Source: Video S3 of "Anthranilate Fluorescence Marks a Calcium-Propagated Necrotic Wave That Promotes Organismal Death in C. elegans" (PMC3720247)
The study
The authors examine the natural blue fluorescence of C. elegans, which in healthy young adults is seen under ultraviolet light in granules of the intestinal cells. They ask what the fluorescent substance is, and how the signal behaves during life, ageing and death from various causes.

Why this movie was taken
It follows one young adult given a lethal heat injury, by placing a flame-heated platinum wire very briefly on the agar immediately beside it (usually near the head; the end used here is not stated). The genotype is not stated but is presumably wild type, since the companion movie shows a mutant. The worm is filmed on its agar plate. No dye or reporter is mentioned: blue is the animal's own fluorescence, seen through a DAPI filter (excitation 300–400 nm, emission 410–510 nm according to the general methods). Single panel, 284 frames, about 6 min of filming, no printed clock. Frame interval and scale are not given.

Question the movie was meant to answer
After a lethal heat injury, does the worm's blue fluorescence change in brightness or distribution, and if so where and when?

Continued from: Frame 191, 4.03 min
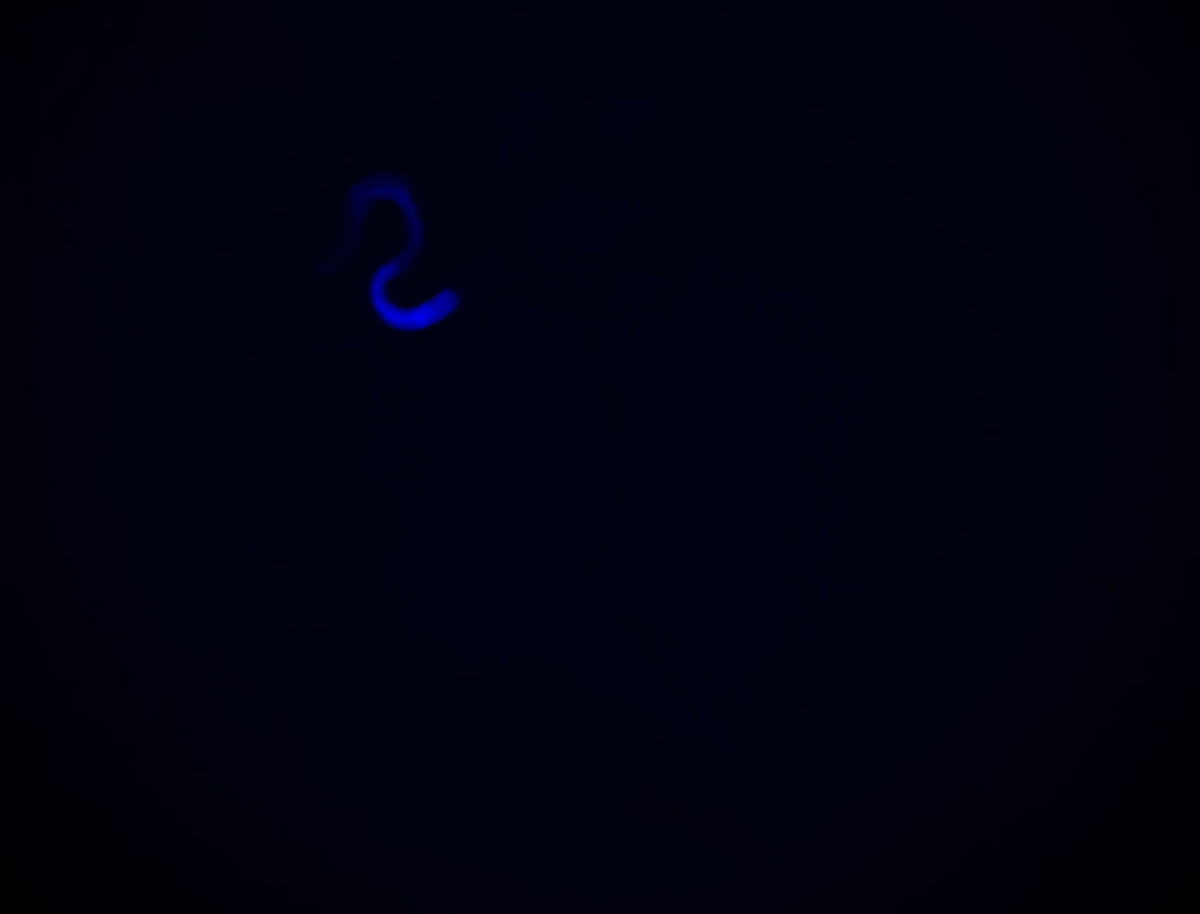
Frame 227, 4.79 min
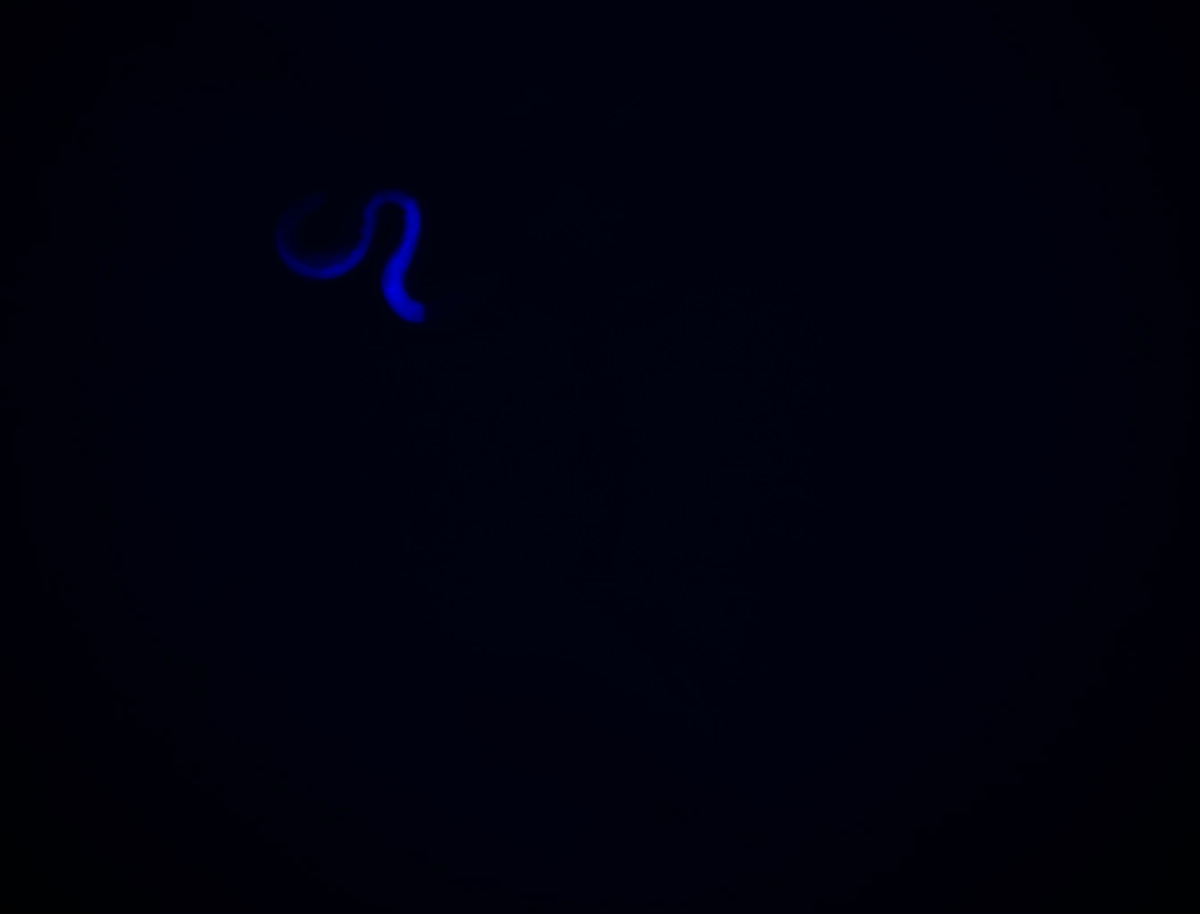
The intestine keeps brightening along most of its length, and the gains now lie farther from the burn. The gut just inside the one-third border, the dimmer stretch beyond it and the far loop each gain by roughly a quarter to a third, and the faint gut near the leading tip nearly doubles. After about 4.4 min the burned-side end is almost at rest, yet the far gut goes on rising, so sliding tissue cannot explain most of it; sharper focus may add a little in the loop. Granules are probably still failing in the distant cells while the cells near the burn have finished, which favours an order running away from the injury. The sharp step between strong and weak gut persists, however, with cells on its near side still more than twice as bright, so delayed, graded injury remains possible.

The first-lit segment dims by about a tenth, much as the agar does. Bleaching or weaker illumination is therefore enough to explain it, without dye leaving those cells.

Body-wall muscle still drives the animal away from the burned end until about 4.4 min. Afterwards travel nearly stops, though the leading end keeps curling, so motor control persists there.

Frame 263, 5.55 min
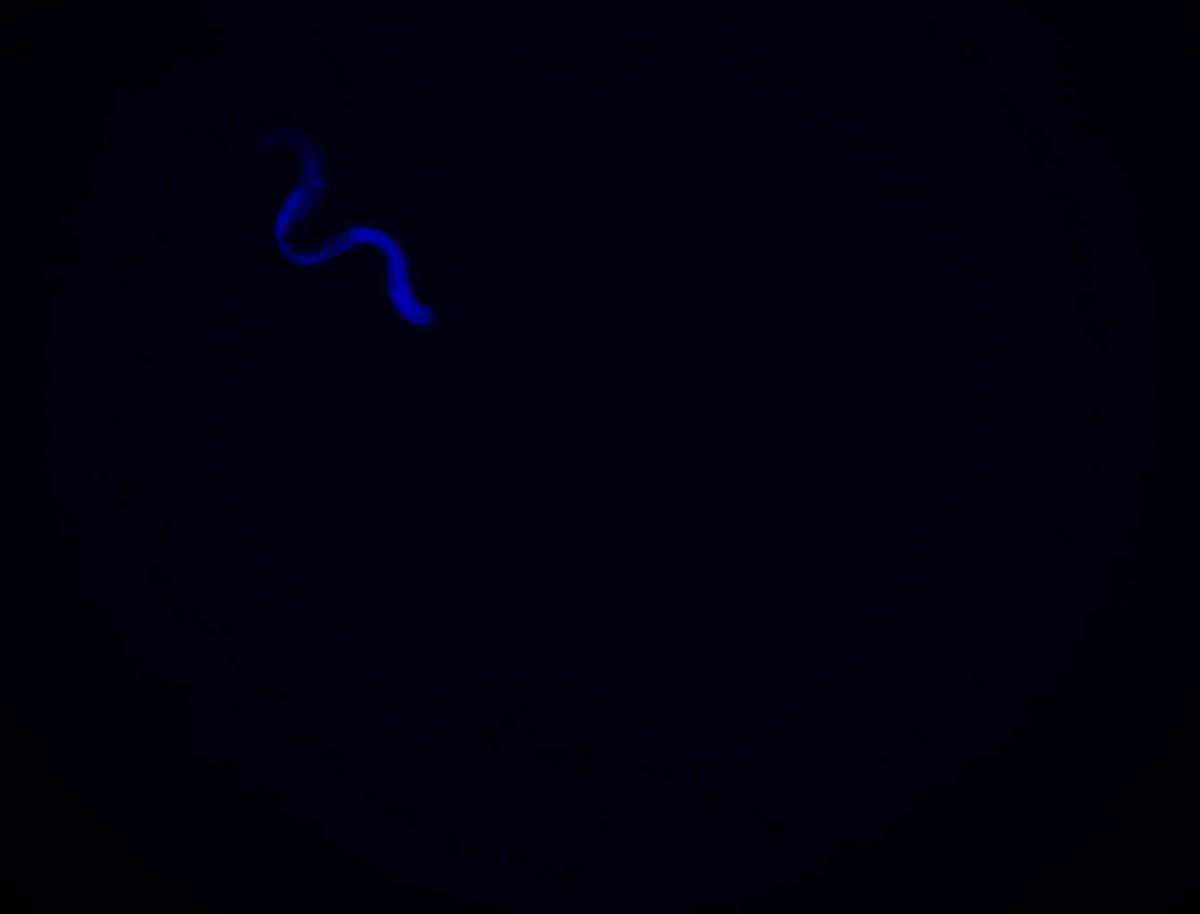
The worm remains alive, and its motor system makes another strong effort. After mostly slow uncurling of the leading end, the unburned half swings out between 5.43 and 5.55 min, adding a new bend near its tip while the older bends shift toward the burned end. That pattern would drive crawling away from the injury, but the burned end stays almost in place, so poor traction or stiff, damaged muscle there may be anchoring it.

The intestine changes more modestly. The gut beyond the one-third border gains a further 15 to 20%, even while the animal is nearly still, and the part near the leading tip gains more, consistent with continuing granule failure. The first-lit segment dims by about a tenth, in step with the agar, so this need not mean dye loss. The opened posture makes plain the pattern measured along the body earlier: a strong segment ending about a third of the way along, a dimmer stretch, then a brighter distant patch. Cells may differ in dye content or injury timing, although a gut thinned by the gonad, bending or focus could also create the gap, so a simple cell-to-cell wave is not secure.

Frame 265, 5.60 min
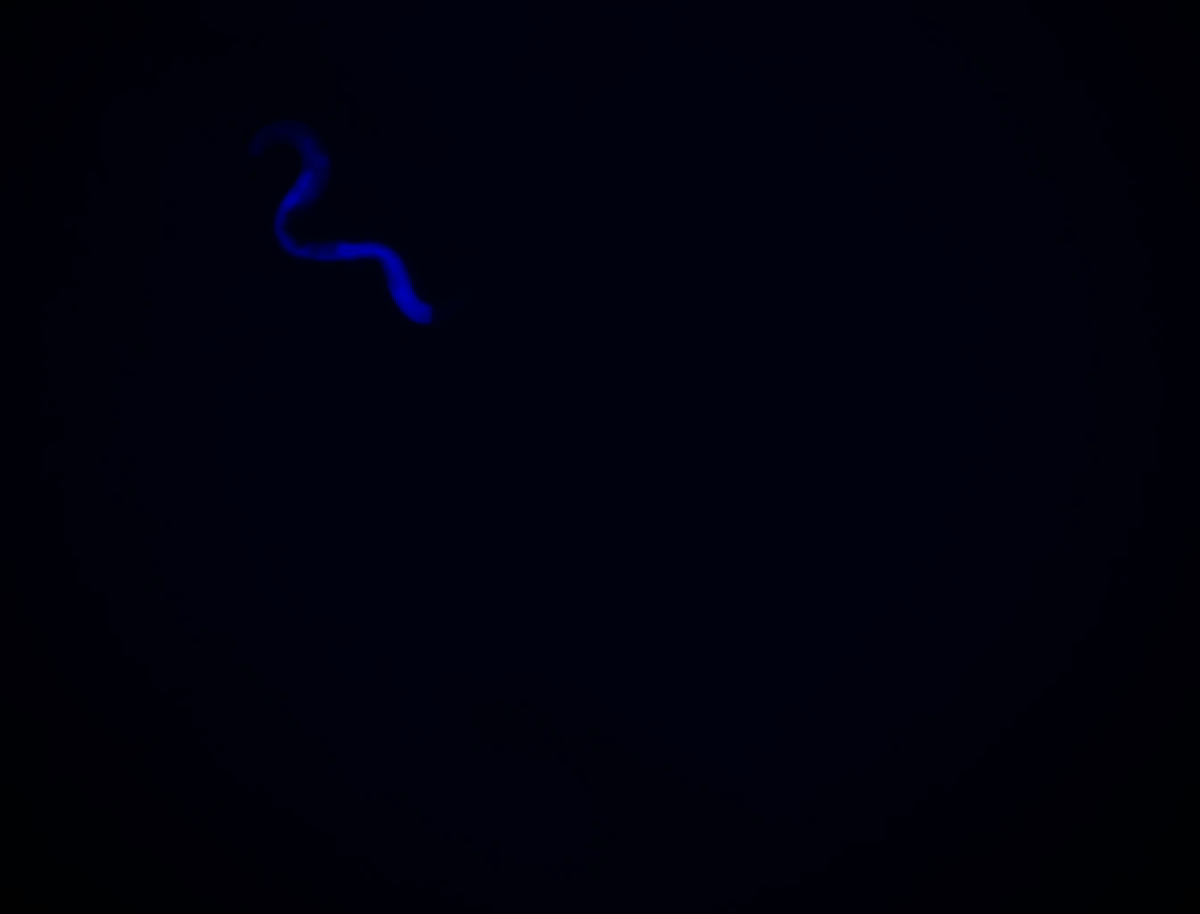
The worm's unburned half is pulling against its injured end. Over about three seconds, tissue slides toward the leading tip: the brighter distant patch moves through the side bend, and the tip reaches further and curls more. The burned end stays almost in place while the bend behind it straightens, like slack being taken up. Body-wall muscle in the intact region is therefore still driving travel away from the injury, and the burned end is probably dragged passively, held by stiff tissue or contact with the agar.

The intestine shows no clear new brightening or spread. The sharp step between strong and dim gut moves with the tissue and keeps nearly the same distance from the burned end. The dim stretch and distant patch also travel through the changing posture, so bending is now a weaker explanation for that gap. Differences between gut cells in dye content or granule failure fit better, though displacement by the gonad and focus remain possible.

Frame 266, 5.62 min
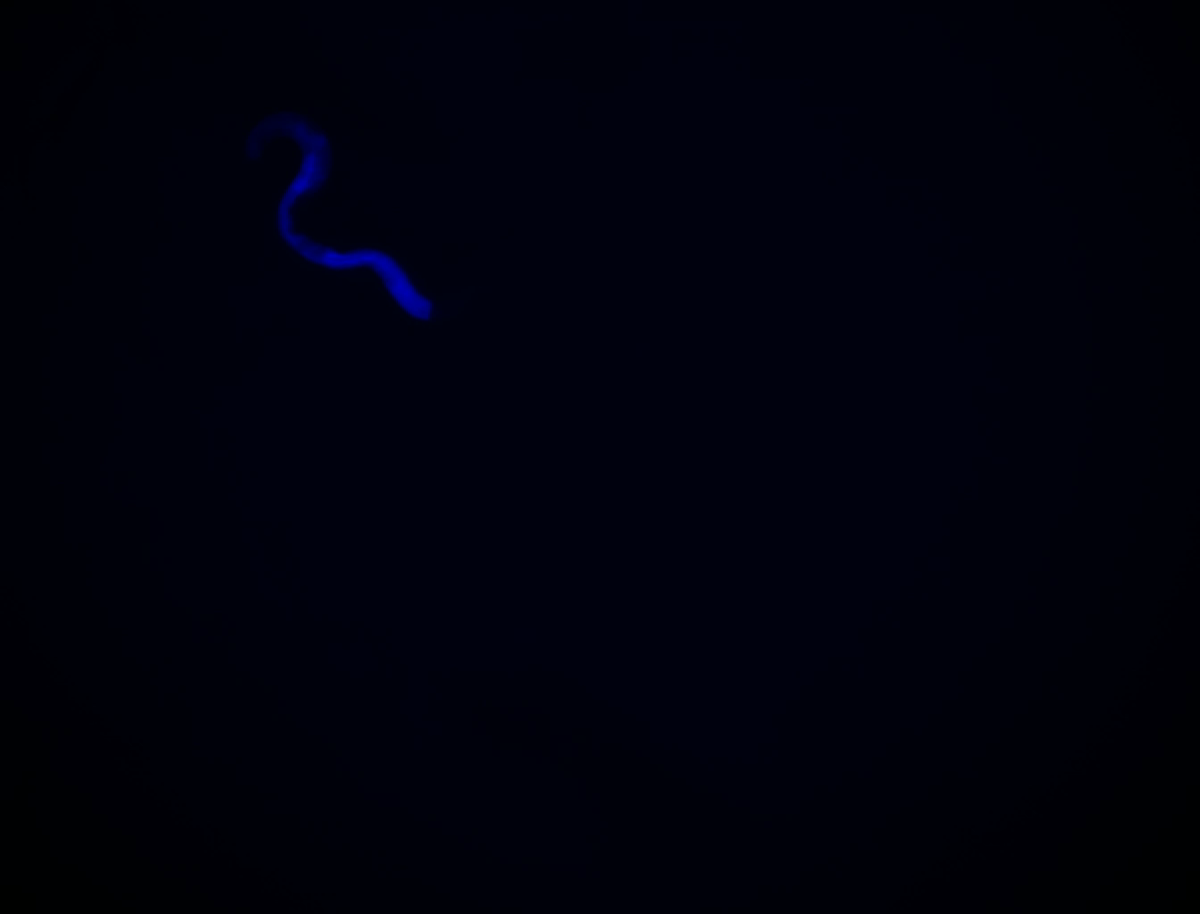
The worm keeps pulling its injured end with the intact half, and in about a second the strain reaches further back. The step between strong and dim gut and the brighter distant patch both slide toward the leading tip, whose curl pushes outward. The burned end barely advances, but it swings into line as the bend behind it flattens. Body-wall muscle beyond the injury is therefore still generating force, while the burned segment probably straightens passively under tension; weak contraction within it cannot be excluded.

The intestine shows no new spread or brightening. Its strong segment keeps about the same length as the tissue moves, as expected if granule failure is much slower than muscle contraction.

The strong fluorescence ends bluntly, with only a trace of tissue beyond, whereas the leading end tapers. This would fit gut meeting a dim pharynx, making head injury and backward escape somewhat more likely, though the anatomy is not resolved.

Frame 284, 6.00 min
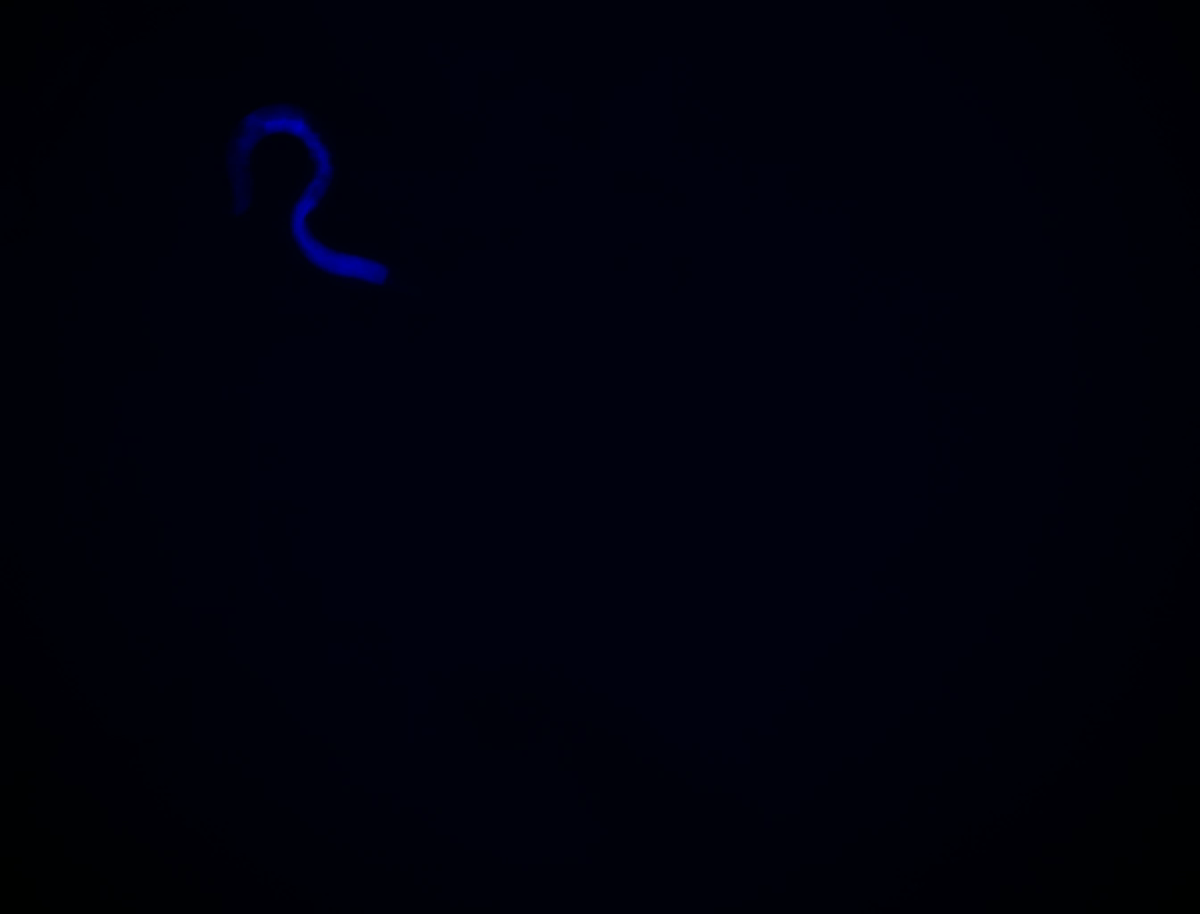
The worm's intact half now drags the burned end free, so that end was only weakly anchored. The bend behind it first straightens, then the whole body slides toward the leading tip, most sharply around 5.8 min and more gently afterwards. Much of the strongly fluorescent segment follows through the bend, probably passively. Motor neurons and muscle therefore still work six minutes into filming, so death of the whole animal is not shown.

The intestine becomes more even as it moves. The step stays roughly a third of the way along but loses contrast: the first-lit segment dims, while the gap beyond it fills in and the distant patch strengthens, with no brightening of the agar. Further granule failure fits the gains; bleaching or dye loss could explain the dimming, and changing posture or focus may contribute. The leading end remains dim, so fluorescence has spread far from the burn but not evenly to the other end. Cell-to-cell calcium spread remains plausible, but delayed, graded heat injury is not excluded.

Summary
The intestine of C. elegans keeps its natural fluorophore packed in acidic granules. Other work proposes that these anthranilates brighten when granules lyse, and finds that the wave along the gut depends on the gap-junction protein INX-16 (PMC3735983). In this burned worm, intestine near one end glowed strongly from the first frame. The gut beside it brightened gradually from the first minute, accelerating after about 2.4 min and reaching half its final gain by about 3.2 min. Beyond a fixed border about a third of the way along, the gut began rising faintly by about 2 min and was half-bright near 4.0 min; the gut near the leading tip came last and stayed dim. At 6.00 min signal ran along most of the body. Granules probably failed progressively away from the injury, by calcium spread or by delayed, graded heat damage. Body-wall muscle and motor neurons in the unburned half kept working, crawling away from the burned end from 3.24 to 4.4 min and dragging it free around 5.8 min.

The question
The movie largely answers this. Fluorescence changes in both brightness and distribution: it is strong at one end only at 0.00 and 2.06 min, strong in the nearby mid-body with a weaker far loop at 3.27 min, and extends through most of the body at 5.55 and 6.00 min. The agar lost more than half its brightness meanwhile, so stronger illumination cannot explain the gain. In the companion movie of a burned inx-16 mutant, the first stretch also fills in slowly up to a similar border, but the gut beyond stays dark. Slow filling near the burn therefore does not need INX-16, whereas the rise beyond the border probably does. No sharp front crosses the gut here; each stretch rises in place. The movie has no pre-burn frame, does not settle which end was heated, though a faint taper beyond the blunt bright end favours the head, and ends with the worm moving, so neither the initial rise nor its timing relative to death is shown.

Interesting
The worm crawls while its gut brightens (3.24–4.4 and 5.55–6.00 min). Motor function therefore outlasts the start of intestinal failure, so gut death may precede whole-animal death. I am confident about the movement, less so about gut cell death; filming a muscle calcium sensor with a gut membrane-integrity dye until movement stops would test this.

The border a third of the way along stays put while both sides brighten, and the gut farther out outshines the stretch just beyond it. Some gut cells may hold less dye or resist failure, though the gonad or focus could contribute. High confidence in the fixed border, moderate in the cause; imaging straightened worms with gut nuclei, calcium and granule pH markers would test it. One mutant worm is thin evidence for coupling; several of each genotype, burned equally, are needed.

The first-lit segment dims as its neighbours gain (after about 4.4 min), at first about as fast as the agar, and in the mutant both fade far more together. Bleaching or falling illumination is the simplest reason, with dye loss possible in the last half minute; comparing sparse with continuous illumination would test it.

